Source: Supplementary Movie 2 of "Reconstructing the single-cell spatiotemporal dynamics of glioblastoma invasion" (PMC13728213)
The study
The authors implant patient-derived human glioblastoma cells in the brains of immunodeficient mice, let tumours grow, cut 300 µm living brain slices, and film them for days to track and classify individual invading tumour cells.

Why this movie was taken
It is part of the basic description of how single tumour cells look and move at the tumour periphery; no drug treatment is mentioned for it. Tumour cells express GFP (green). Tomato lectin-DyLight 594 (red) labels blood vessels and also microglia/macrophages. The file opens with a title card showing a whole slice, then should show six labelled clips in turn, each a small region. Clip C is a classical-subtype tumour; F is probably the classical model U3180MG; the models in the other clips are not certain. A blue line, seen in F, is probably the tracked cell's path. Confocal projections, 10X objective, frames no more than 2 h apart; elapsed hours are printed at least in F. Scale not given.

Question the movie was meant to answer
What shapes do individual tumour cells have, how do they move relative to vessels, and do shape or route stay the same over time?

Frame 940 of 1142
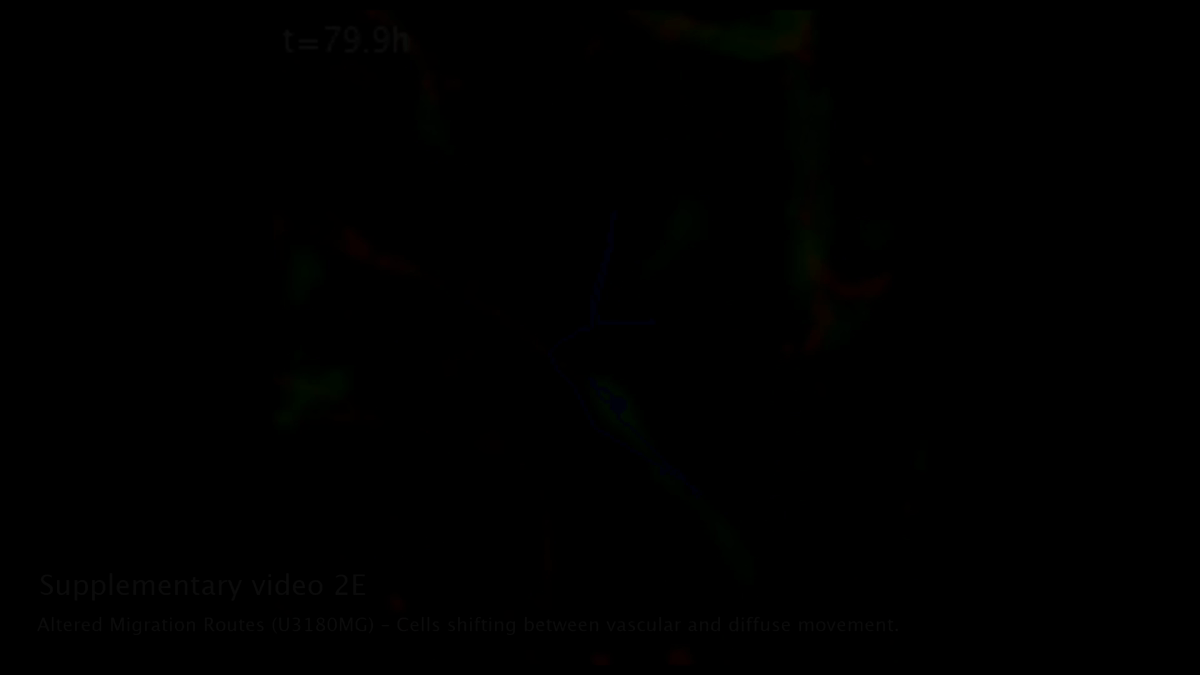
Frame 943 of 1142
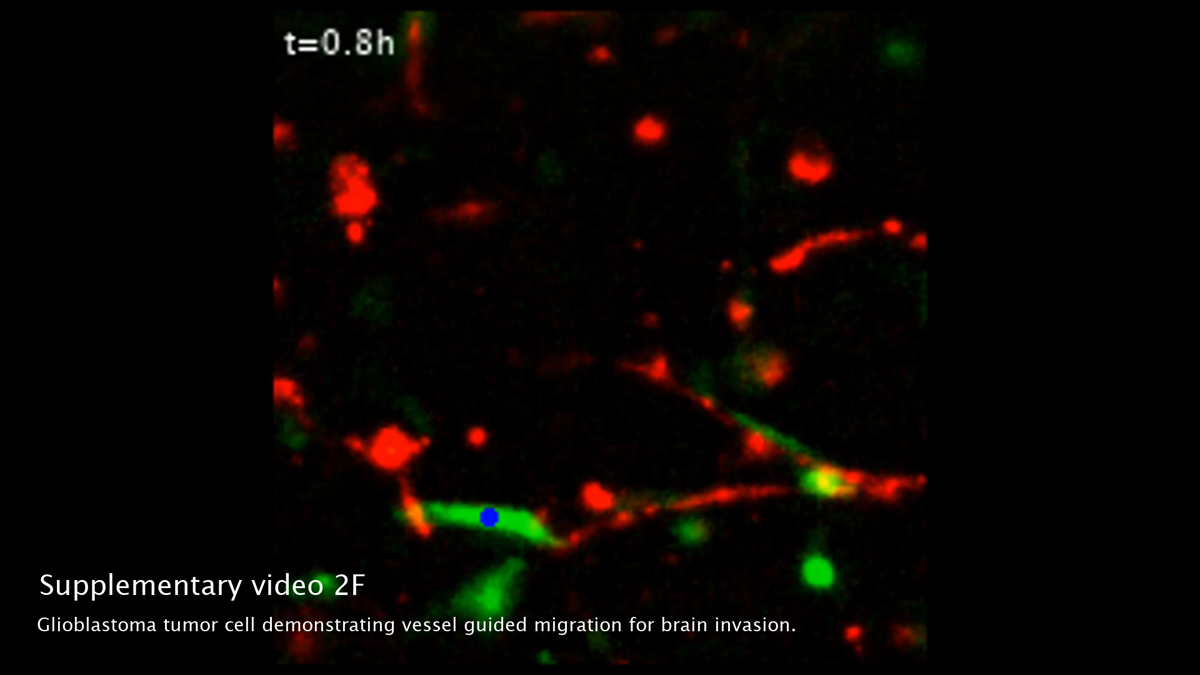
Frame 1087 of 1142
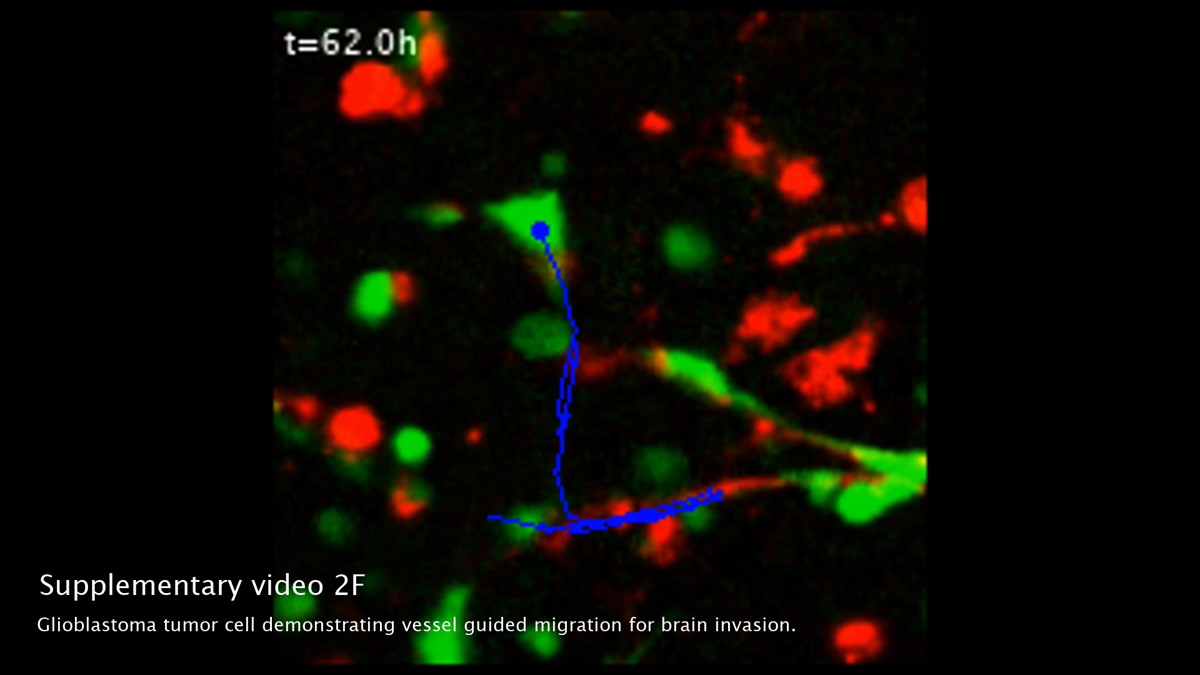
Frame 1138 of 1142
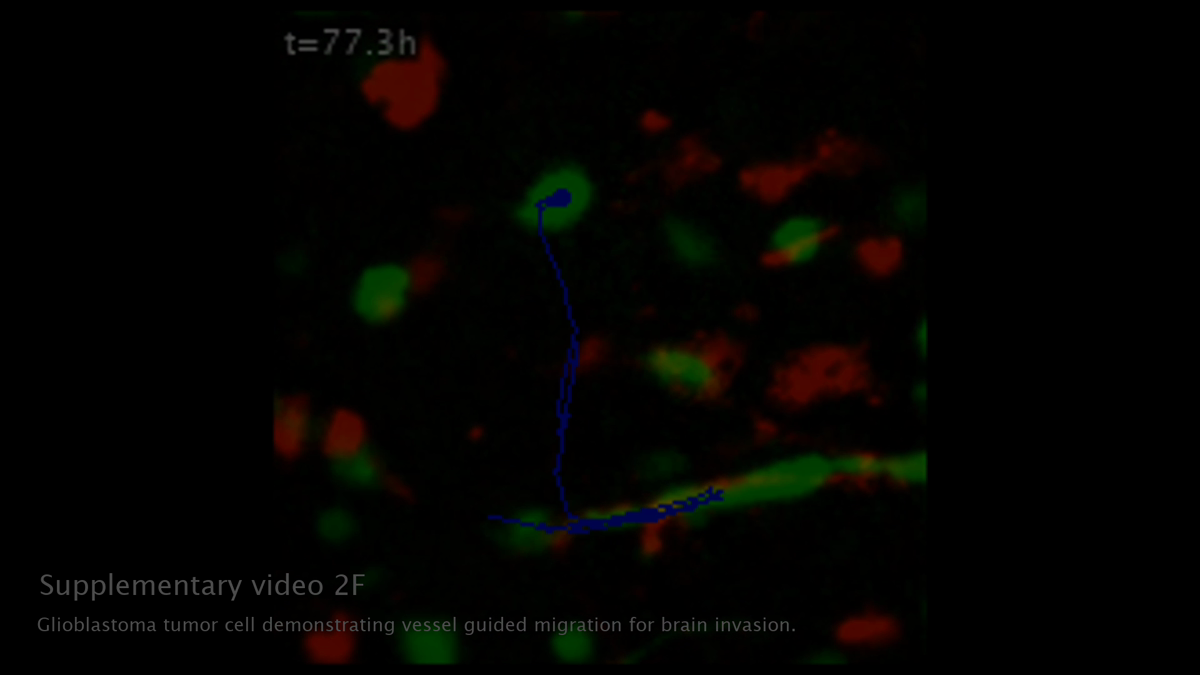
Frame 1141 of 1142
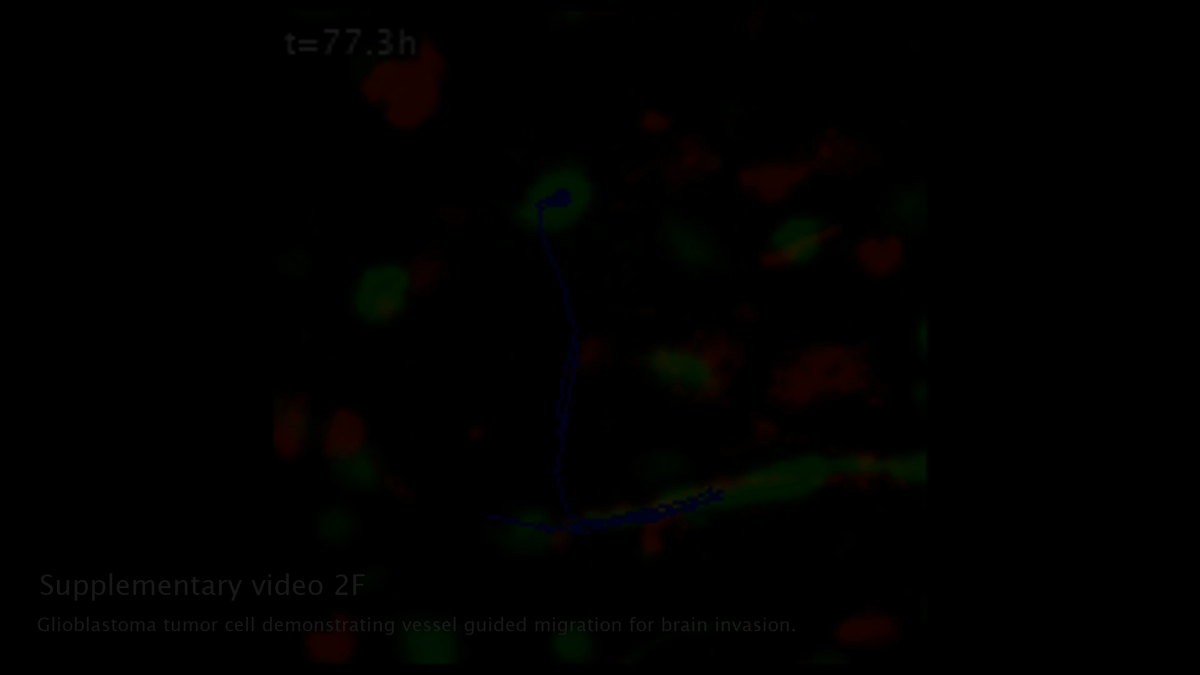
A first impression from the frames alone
A capillary segment stable for about 62 h shortens when a tumour cell reaches it. Seen: the segment keeps nearly the same outline and both ends from 0.8 to 62.0 h, while tumour cells use other vessels. By 71.4 h a dim GFP-positive cell lies on it and the lectin line is shorter, having lost its far end. By 77.3 h only a thin lectin line crosses the GFP-positive oval. The long quiet period is an internal control that the vessel changes in clips D and E lack. Inference: the cell pulled, compressed or covered the segment, or its arrival coincided with late regression. A lectin-positive body near the far end could also have cut or pulled it. The notes recorded the cell's arrival but not the shortening.

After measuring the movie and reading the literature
Vessel tip vanishes beneath immune-like cell before tumour contact
In one small vessel fragment in a living brain slice, the far tip vanished while a round, vessel-dye-positive cell (probably a microglial cell or macrophage) lay on it, one frame before the tumour cell first blamed for it clearly overlapped the opposite end.

First, what is missing: the claim of phagocyte removal needs a z-stack, cell markers and a loss rate for touched against untouched tips. None could be done with these movies, and the count available speaks against contact being sufficient: a round lectin-positive body overlapped the neck or bulb about 4 times and only the last overlap was followed by loss.

What is seen is one fragment in clip F, away from the vessels the tracked tumour cell uses. It has a bright core, a dim beaded neck and a terminal bulb, all in place to about 68 h, although the core's thresholded area shrank slowly over the first 31 h and the bulb brightened. The first reader was right that its far end is then lost. The order of events differs from that reading.

From 65.5 h a round lectin-positive body sits beside the bulb. By 68.8 h body, neck and bulb merge. At 69.7 h the neck is dark, from 104/76 to 19/11, while the core keeps its brightness. When the body later moves aside, the bulb site is empty. Fading or covering is unlikely; a depth change of the tip alone is not excluded.

The tumour cell named by the reader comes from the other side and overlaps the near end only from 70.5 h. Under it the core does not shorten. A lone fragment in the U3180MG clip of Movie 3 also gained tumour contact without sudden loss. Pulling by this cell is not supported. But a second, dim GFP-positive body lay within 20 px of the bulb at all 5 time points from 65.5 to 68.8 h, so tumour influence at the far end stays open.

The best reading, at about 50%, is that a microglial cell or macrophage removed or detached the tip of a capillary remnant. Identity and engulfment are inferred from the paper's Iba1 match. Spontaneous breakage of a weak neck is the main rival.

The source paper reports vessel disorganisation, sometimes before tumour contact, and microglia engaging tumour cells, but not this event in the text and supplementary figures viewed. Macrophages with engulfed vessel material during regression are known from wounds. What is new is one untested instance. No rate could be measured: both automatic counts were unspecific. The finding is a real single event, wrongly timed at first reading, and probably of a known kind.

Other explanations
1. Spontaneous late detachment of an already dim, beaded neck, with the lectin+ cell only present or collecting debris (about 25%). For: neck thin from the start; core area fell before any contact; about 3 of 4 body overlaps did no harm. Against: abrupt loss in the frame after full merging.

2. The second, dim GFP+ body at the far end, not the cell the reader named (about 12%). For: it appears within 20 px of the bulb at 65.5 h, about 4 h before loss, and in all 5 time points up to loss. Against: no visible overlap with the neck before loss; depth unknown; the lectin+ body lies directly on the site.

3. The named tumour cell pulled or compressed the fragment (about 5%). Against: it overlaps the near end one frame after loss at the far end, and the core does not shorten. An undetected thin process or soluble signal is not ruled out.

4. Depth shift, hiding or display artefact (about 8%). Against: core brightness unchanged and the bulb site uncovered and dark at 76.5-77.3 h. Needs the raw stack.

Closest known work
Nearest opened: PMC6028026 (keyword passages). Live imaging of mouse and zebrafish wounds: macrophages associate with vessels, contain engulfed endothelial material during regression, and their ablation leaves more vessels. Same: phagocyte and vessel loss. Differs: wounds, reporters and ablation. New here: only one untested event in a glioma brain slice, with timing relative to a tumour cell.

PMC13728213 (source, opened): same system, vessel disruption before tumour contact and lectin+ microglia, but not linked to tip loss in the parts read.

PMC4811501 (opened): glioma slice culture measuring vessels and microglia; no such event in the passages returned.

PMC8421455 (opened): capillary-associated microglia; the one passage returned concerns vessel tone.

PMC4401640, PMC4401649 (abstracts only): regression by endothelial rearrangement, supporting rival 1. PMC8553622, PMC6260986 (abstracts only): string vessels or microvessel remnants in diseased brain.

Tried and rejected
Tumour-cell pulling: disfavoured by order of events. A faint early green line along the fragment at 61-69 h fits red bleed-through (about 8% of red). Core shortening after contact: not found; arc length was 83-91 px from 69.7 to 75.6 h and wrongly traced after that.

Automatic vessel-loss screen: first run gave no output; the rerun recovered the target (frame 1107, x 888, y 215) but also listed GFP-adjacent losses with no lectin+ body near, for example in 3E, and many moving cells; unspecific. Automatic contact-episode count: 39 to 58 of 81 time points counted as contact depending on threshold, because the mask includes the bulb itself; not usable. Lone 3E fragment: right end 540 px at frame 863 and 539 px at frame 899 while GFP contact rose from 140 to 973 px; its area fell slowly from the start and on through contact, 1664 to 1511 px.

